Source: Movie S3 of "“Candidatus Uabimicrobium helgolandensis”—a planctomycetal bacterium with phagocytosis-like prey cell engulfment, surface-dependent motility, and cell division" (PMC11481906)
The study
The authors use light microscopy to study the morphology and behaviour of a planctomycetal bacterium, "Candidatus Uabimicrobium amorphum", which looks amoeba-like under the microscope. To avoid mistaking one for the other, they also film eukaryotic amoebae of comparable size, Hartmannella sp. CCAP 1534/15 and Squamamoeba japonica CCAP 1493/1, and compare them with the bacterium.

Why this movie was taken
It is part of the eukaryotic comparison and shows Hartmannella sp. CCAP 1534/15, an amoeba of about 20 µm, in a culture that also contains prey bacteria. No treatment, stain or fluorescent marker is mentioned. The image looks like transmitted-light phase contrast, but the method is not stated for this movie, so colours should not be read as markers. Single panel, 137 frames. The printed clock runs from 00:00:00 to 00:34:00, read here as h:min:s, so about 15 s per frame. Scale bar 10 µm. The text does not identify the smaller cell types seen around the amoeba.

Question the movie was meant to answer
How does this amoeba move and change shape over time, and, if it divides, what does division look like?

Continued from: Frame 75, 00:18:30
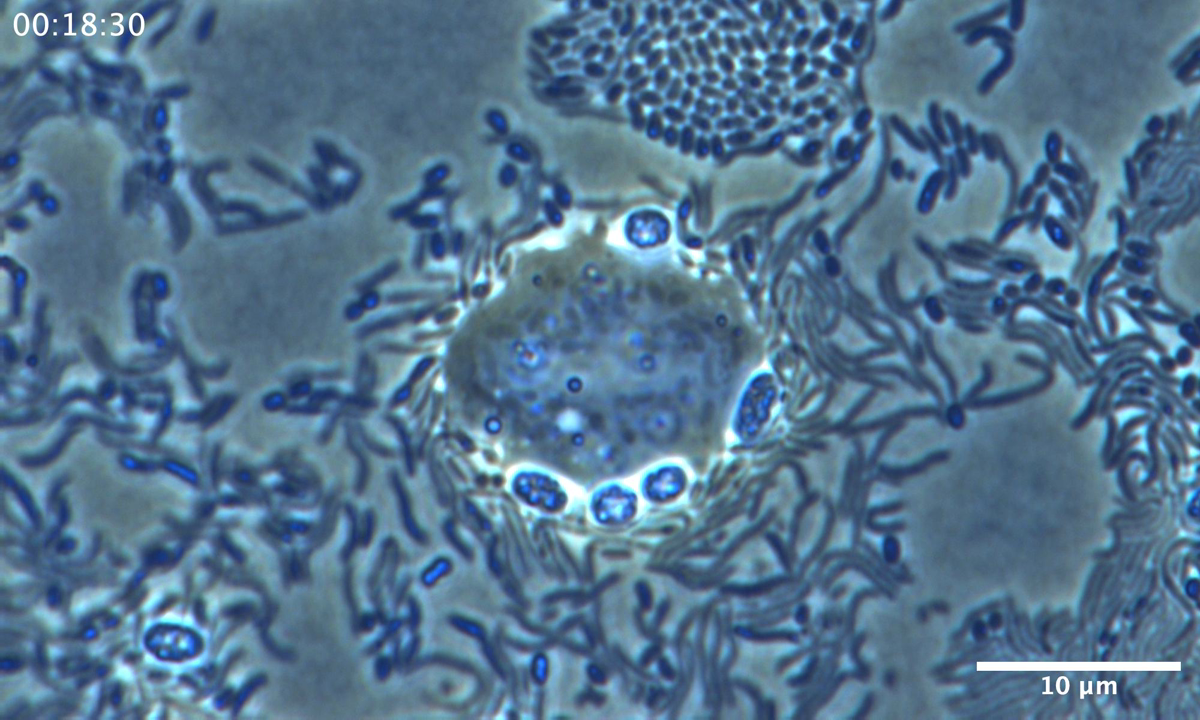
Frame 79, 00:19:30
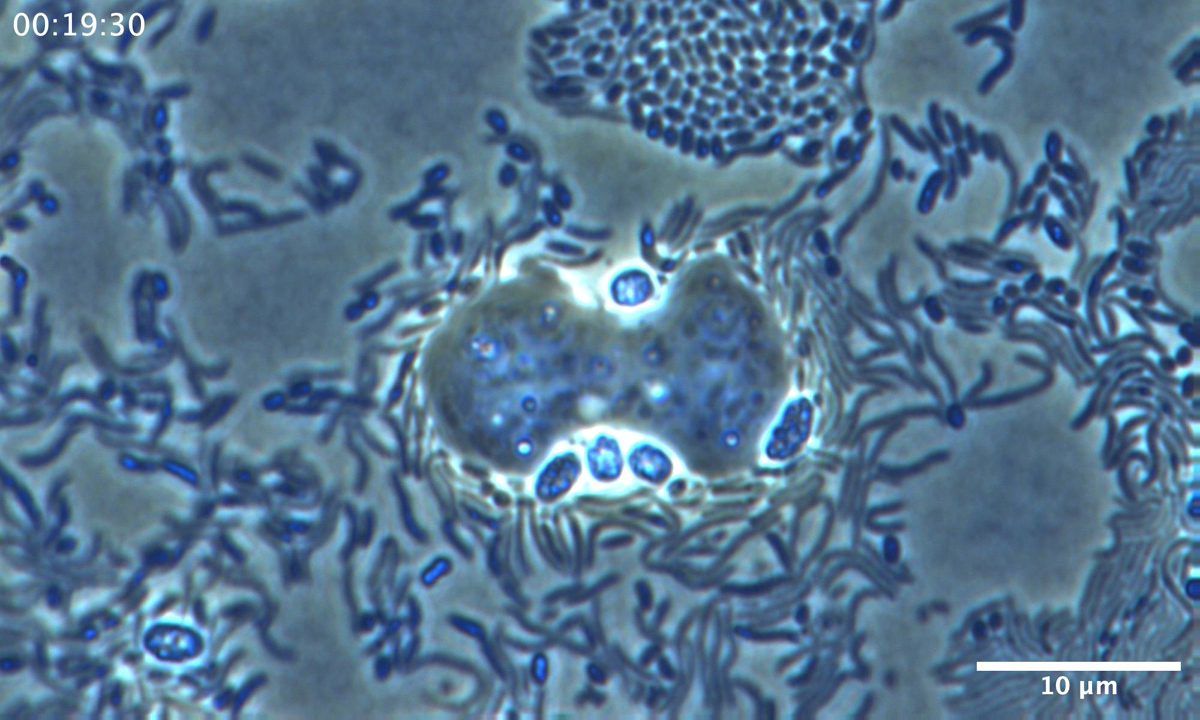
The amoeba is now in cytokinesis, which strongly supports the earlier reading of anaphase. Both flanks flatten by 19:00, turn concave by 19:15 and deepen into opposing furrows by 19:30, halving the waist from about 11 to 5–6 µm within a minute. The furrows lie midway along the nuclear bar and across its axis, as expected if the spindle sets the cleavage plane. A contractile actomyosin band is the likely driver, though outward traction by the two ends could also contribute. The ends swell and each advance roughly 1 µm, probably as cytoplasm leaves the waist, and droplets occupy both similarly sized halves.

The pale bar fades into the granular cytoplasm, so separate daughter nuclei cannot be confirmed, and a broad bridge still joins the halves. The persistent vacuole-like body sits near the bridge, and a smaller bright one appears across it, newly filled or refocused.

The apical ovoid and the group of three follow the margins inward, fitting adhesion or inflow behind the furrow; all remain outside.

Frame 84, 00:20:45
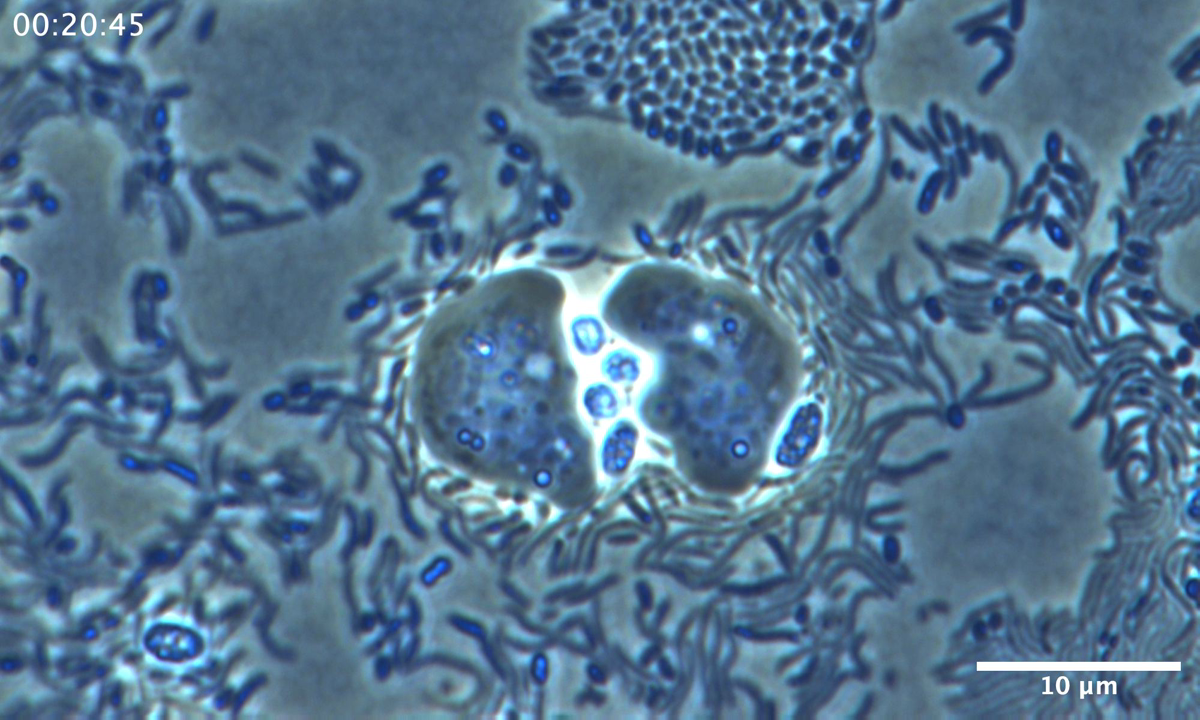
The amoeba completes cytokinesis, becoming two similarly sized daughters, each about 9 by 11 µm. The opposing furrows close the waist to about 2 µm by 20:00, leaving a pale bridge with the vacuole-like body inside it. The bridge thins further by 20:15, and none is visible at 20:30, about 90 s after the first clear constriction. A fine thread could still be hidden in the bright phase halo. The outer ends advance only about 0.5 µm each, so furrow contraction probably did most of the work, with traction helping at most.

The daughters resume lobe formation almost at once. Clear cytoplasm swells at their corners beside the cleft, and the margin facing it in one daughter becomes deeply concave by 20:45, suggesting that cortical activity shifts back from cleavage to motility.

The bridge's vacuole-like body disappears by 20:30; a pale body in the other daughter at 20:45 may be the same one or a refilled vesicle. Daughter nuclei remain unresolved. Four ovoids now line up in the cleft, outside both cells.

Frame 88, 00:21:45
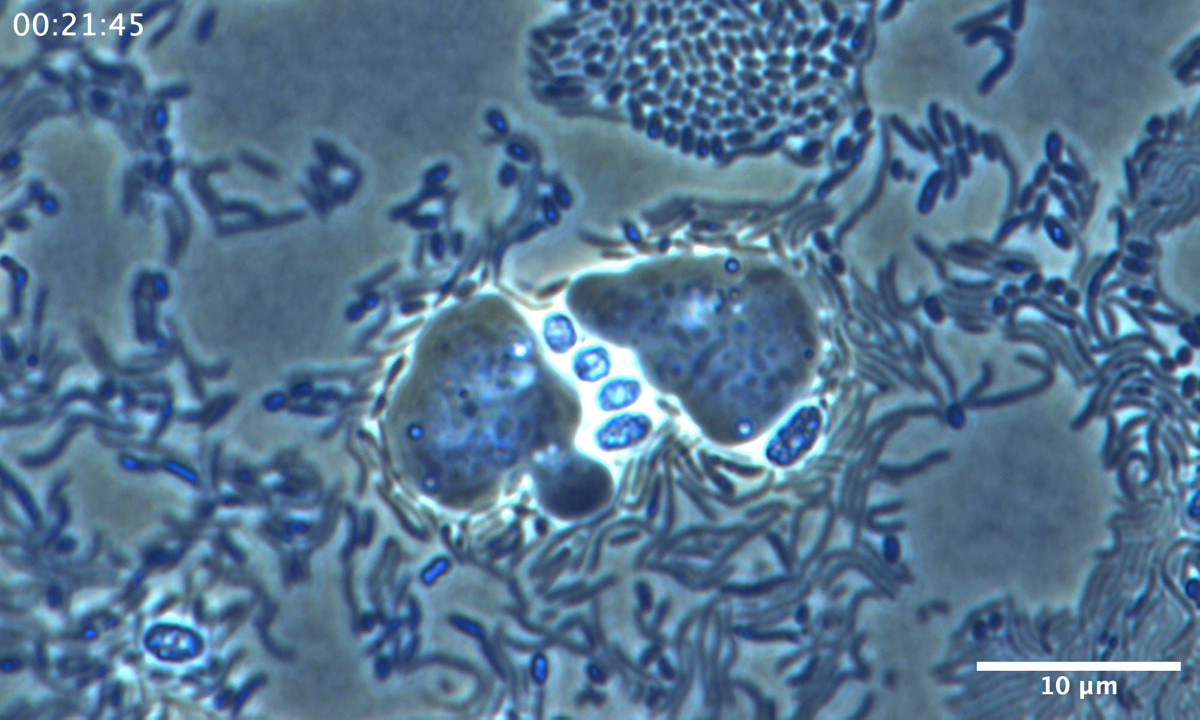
The two daughters now move as independent amoebae, each restarting lobe-driven motility on its own pattern. In the daughter with the concave margin, the notch deepens until 21:00, then fills out by 21:15. By 21:45 this cell has extended a clear lobe over the apical end of the cleft while its opposite end withdraws 2–3 µm, so cytoplasm probably flows forward as the rear contracts.

Its sister instead rounds up a corner at the other end of the cleft. Between 21:15 and 21:45 it swells into a dark, granule-free lobe nearly 4 µm wide on a narrower base. The smooth sphere fits pressure-driven blebbing through weakened cortex. The notch beside it holds bacterial rods, but uptake is not shown, and the narrowing is not another division.

Tiny bright vesicles gather at the lobe's base, possibly a contractile vacuole re-forming. The four ovoids line up in the open cleft, still outside; no bridge is visible, strengthening the reading of complete separation.

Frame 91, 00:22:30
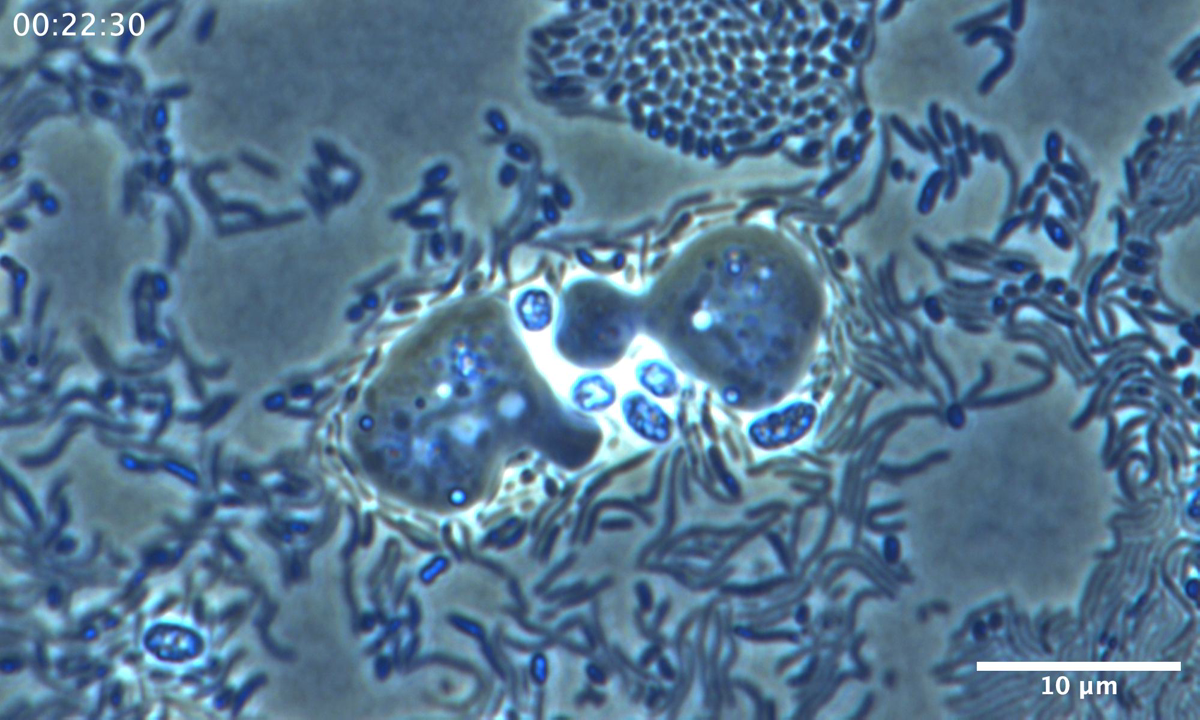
Both daughters keep swapping lobes, now in opposite phases. In the daughter at the apical end of the cleft, the broad clear lobe becomes a granule-free knob nearly 4 µm wide as its base narrows to about 2 µm by 22:30, while the body behind rounds to roughly 9 µm. Cortical contraction around the neck probably holds back organelles as clear cytoplasm fills the knob. The exclusion is not complete, since a blurred droplet lies in the neck at 22:15. Nothing suggests a nucleus moving into the knob, so a second division is unlikely.

The sister's spherical lobe first gains a wider base, then shrinks to a short, tapered projection by 22:30. Its opposite margin spreads about 2 µm away from the cleft, so cytoplasm is probably shifting that way.

The sister's tiny vesicles thin out and disappear near a persistent pale body, through fusion, discharge or refocusing. In the other daughter, a diffuse bright area resolves into a vesicle almost 1 µm wide, possibly its own contractile vacuole. The knob pushes the apical ovoid away from the other three; all four remain outside.

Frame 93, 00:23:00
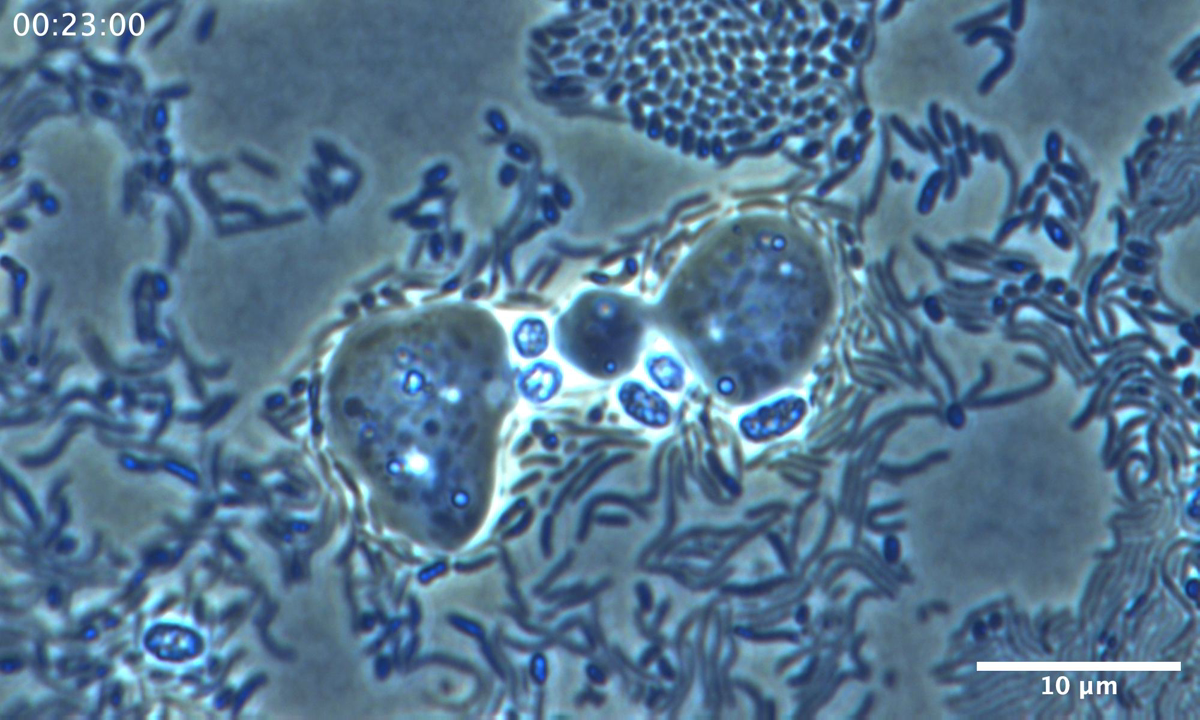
The two daughters now diverge: one gives up its lobe and turns, while the other keeps its knob on a tightening neck. In the sister, the tapered projection shrinks to a point by 22:45 and is absorbed by 23:00. That cell broadens at its apical end and pushes a blunt end about 2 µm toward the surrounding rods, so contraction on the cleft side probably sends cytoplasm there. The two nearest ovoids close up along the withdrawing margin, still outside.

The other daughter's knob rounds up, and its neck narrows to roughly 1 µm. Two small inclusions lie inside the knob by 22:45. They probably passed while the neck was wider, as the droplet seen in it at 22:15 suggests, making the neck a sieve rather than a seal; nothing shows a nucleus entering or the knob detaching.

This daughter's bright vesicle persists at 22:45 but is reduced by 23:00, while one sharpens in the sister. Contractile-vacuole emptying and filling could explain this, as could refocusing.

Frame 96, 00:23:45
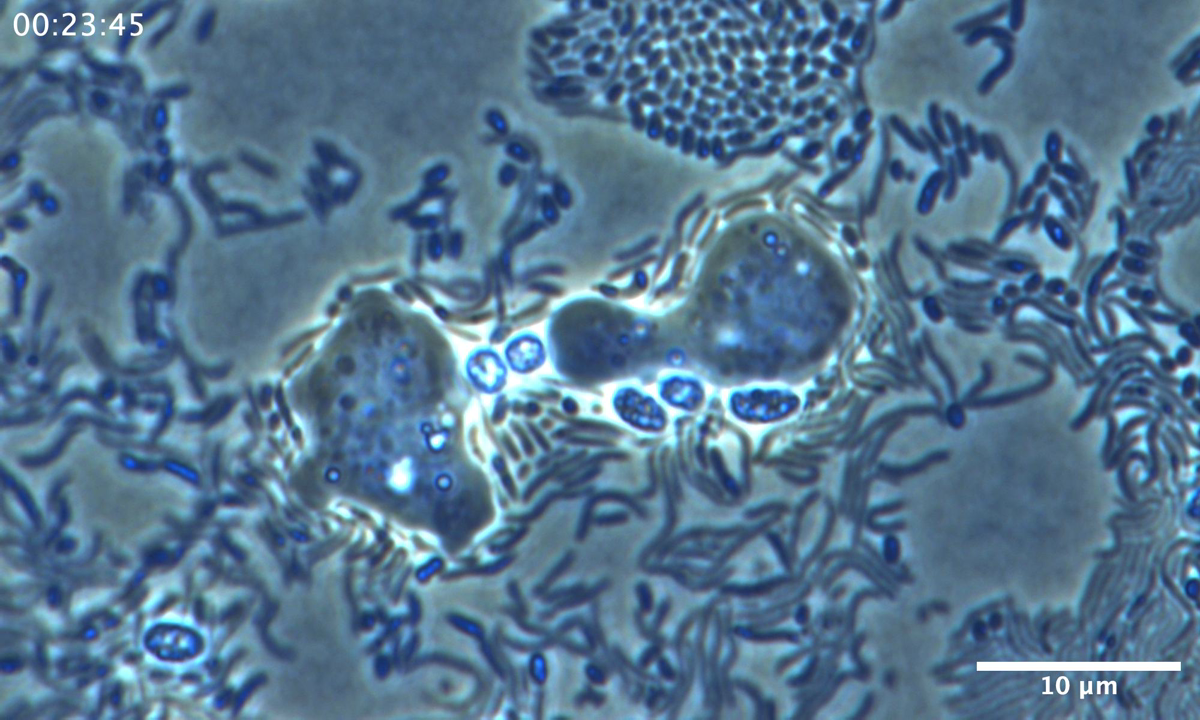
The knob-bearing daughter relaxes its neck and reunites the knob with its body. The neck is still narrow at 23:15, but widens by 23:30 and is about 2.5–3 µm across at 23:45. Droplets now lie along the connection, including one that has moved about 2–3 µm from the body's edge, so a loosened contractile cortex probably lets granular cytoplasm flow through. This confirms that the constriction was a reversible step in motility, not a second division.

Its sister moves about 2 µm away from the cleft, first narrowing, then drawing out several corners by 23:30. One, beside the cleft, is a granule-free lobe. The margins between corners turn concave, fitting cortical tension between adhesions. The nearer ovoid follows the retreating edge, still outside.

Tiny vesicles ring the sister's bright vesicle at 23:15, and it looks slightly larger by 23:45, supporting contractile-vacuole filling. A separate pale body at its cleft-side membrane disappears by 23:30, through discharge or refocusing.

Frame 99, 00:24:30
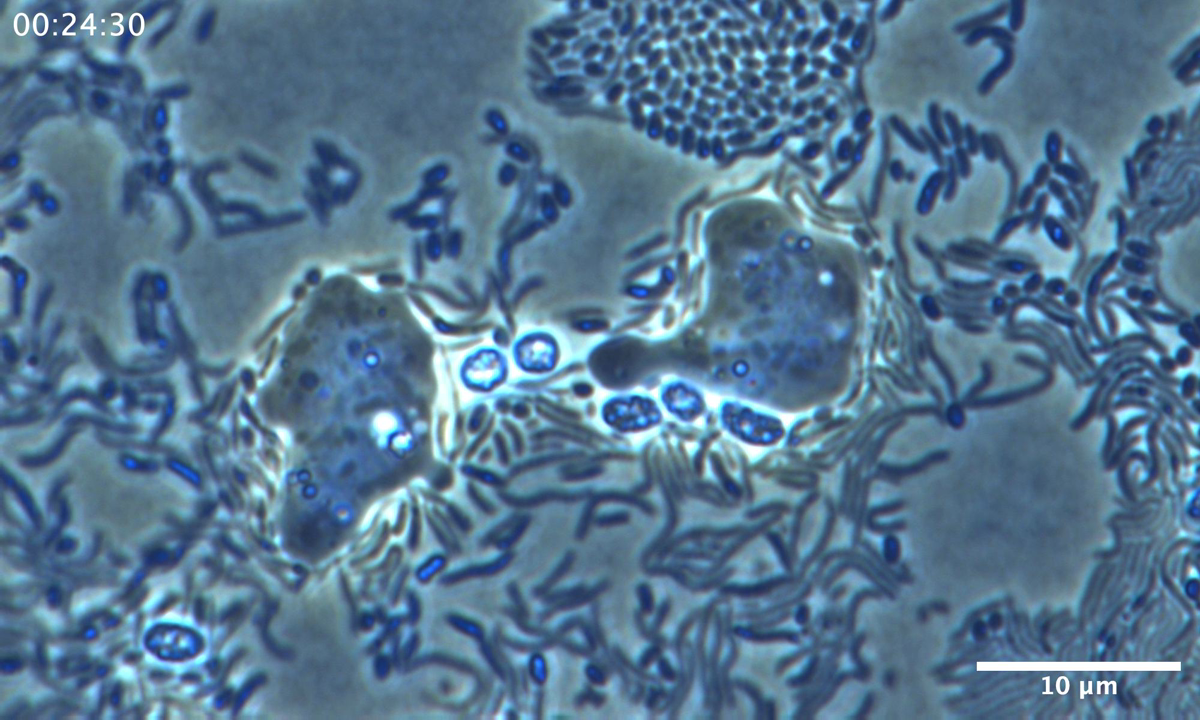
Both daughters now withdraw a lobe on the cleft side and send cytoplasm elsewhere. In the knob-bearing daughter, a droplet first edges into the knob by 24:00, then reverses through the neck and lies in the body by 24:30. The knob's tip pulls back about 2 µm, mostly in the last 15 s, and shrinks to roughly 2–2.5 µm wide. The body gains a broad corner at its basal end, displacing the ovoid there, so contraction of the knob's cortex probably drives its contents back, confirming that it was a temporary lobe.

The sister's granule-free corner rounds out by 24:00, narrows to a finger by 24:15 and is only a nub by 24:30. A neighbouring corner then advances about 3 µm, with droplets following, as expected for redirected flow. Its bright vesicles move the opposite way, about 2–3 µm, staying behind the new front; no discharge is seen. Rods fan into the vacated notch, but uptake is not shown.

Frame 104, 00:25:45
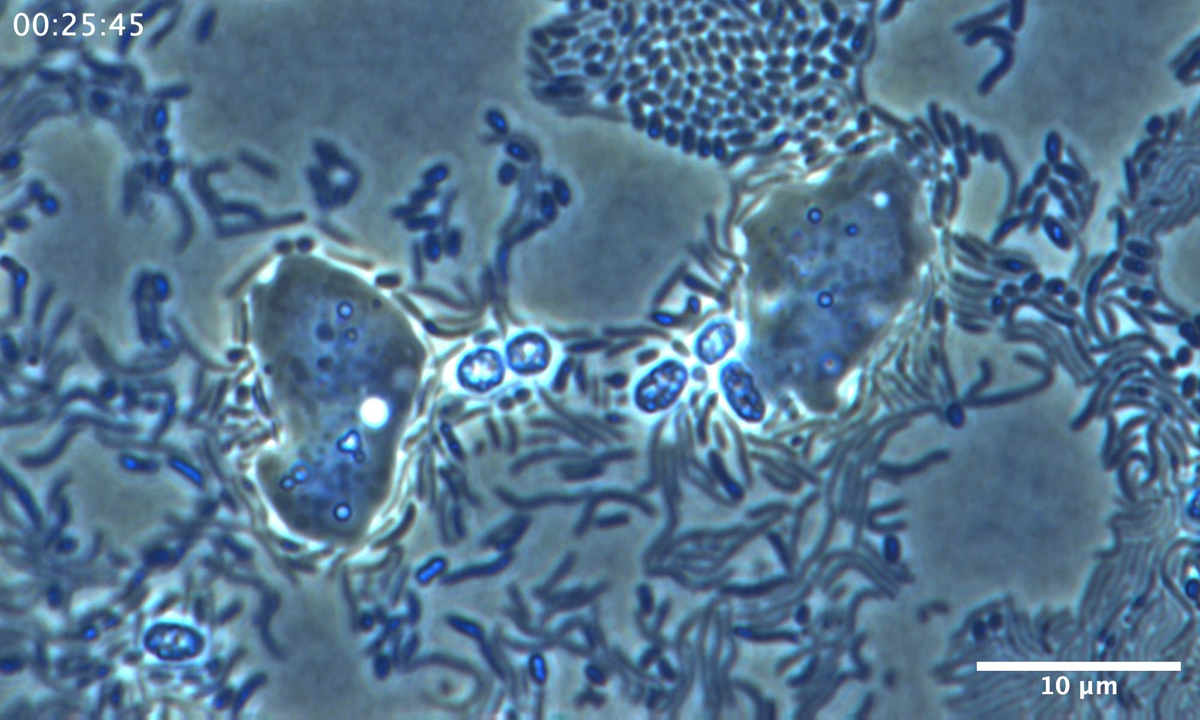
The knob-bearing daughter finishes absorbing its knob and turns the released cytoplasm toward the rod colony, restarting whole-body travel. The knob disappears within 15 s, by 24:45, and leaves no fragment. A clear corner then rises on the far apical side by 25:00, overtakes a neighbouring corner and has advanced about 3–4 µm by 25:30; the concave margin between them fills in. The bright vesicle and droplets move with this front. Behind it, the basal margin retracts and becomes scalloped from 25:15, probably where adhesions resist actomyosin contraction. The three ovoids swing around and crowd against the withdrawing flank, still outside.

The sister absorbs its nub by 24:45, then swells at its basal end; droplets occupy this formerly clear front. A notch deepens on the side away from the cleft, but it is one-sided and leaves a waist about 7 µm wide, so it fits the margin lagging between lobes better than cleavage. A tiny vesicle beside the sister's bright vesicle is seen to 25:15 and gone at 25:30, just as the larger one rounds up and grows from about 1.2 to 1.4 µm. That fits fusion during contractile-vacuole filling. The triangular body nearby is rimmed like the refractile droplets, so it is probably a cluster of them.

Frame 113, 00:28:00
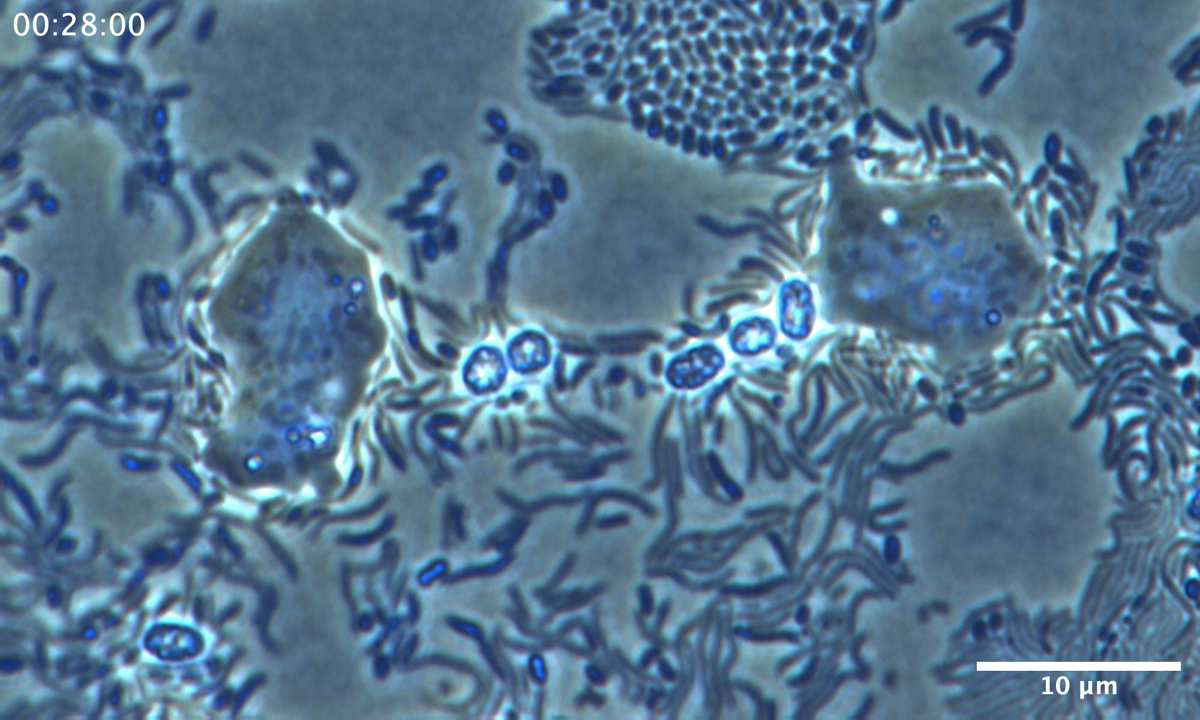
Both daughters now travel as whole cells, and the sister probably empties its contractile vacuole. The daughter by the rod colony turns along the colony's edge, its body shifting about 5 µm away from the cleft. Its rear narrows into a blunt tail by 27:00, then draws in by 28:00 as droplets spread into the new front, fitting rear actomyosin contraction driving cytoplasm forward. The three ovoids are drawn into a line behind the tail, supporting adhesion or drag. The inner end of one overlaps the margin and loses its halo there from 26:15 to 26:45, but it is clearly outside by 27:00, so overlap alone is no proof of uptake. The bright vesicle barely moves, so it ends nearer the rear, as contractile vacuoles often do.

The sister shifts about 2 µm apically as its basal end retracts. Its large vesicle, almost 1.5 µm across, persists through 27:15 and is gone at 27:30, leaving only the separate pale body that already lay beside it. Loss within 15 s suggests rapid discharge. By 28:00 only a small diffuse bright patch shows, next to the droplet cluster, so refilling is not yet clear. Its basal lobe curls around the rod-filled notch, which then largely flattens without visible uptake, confirming that it was no cleavage furrow.

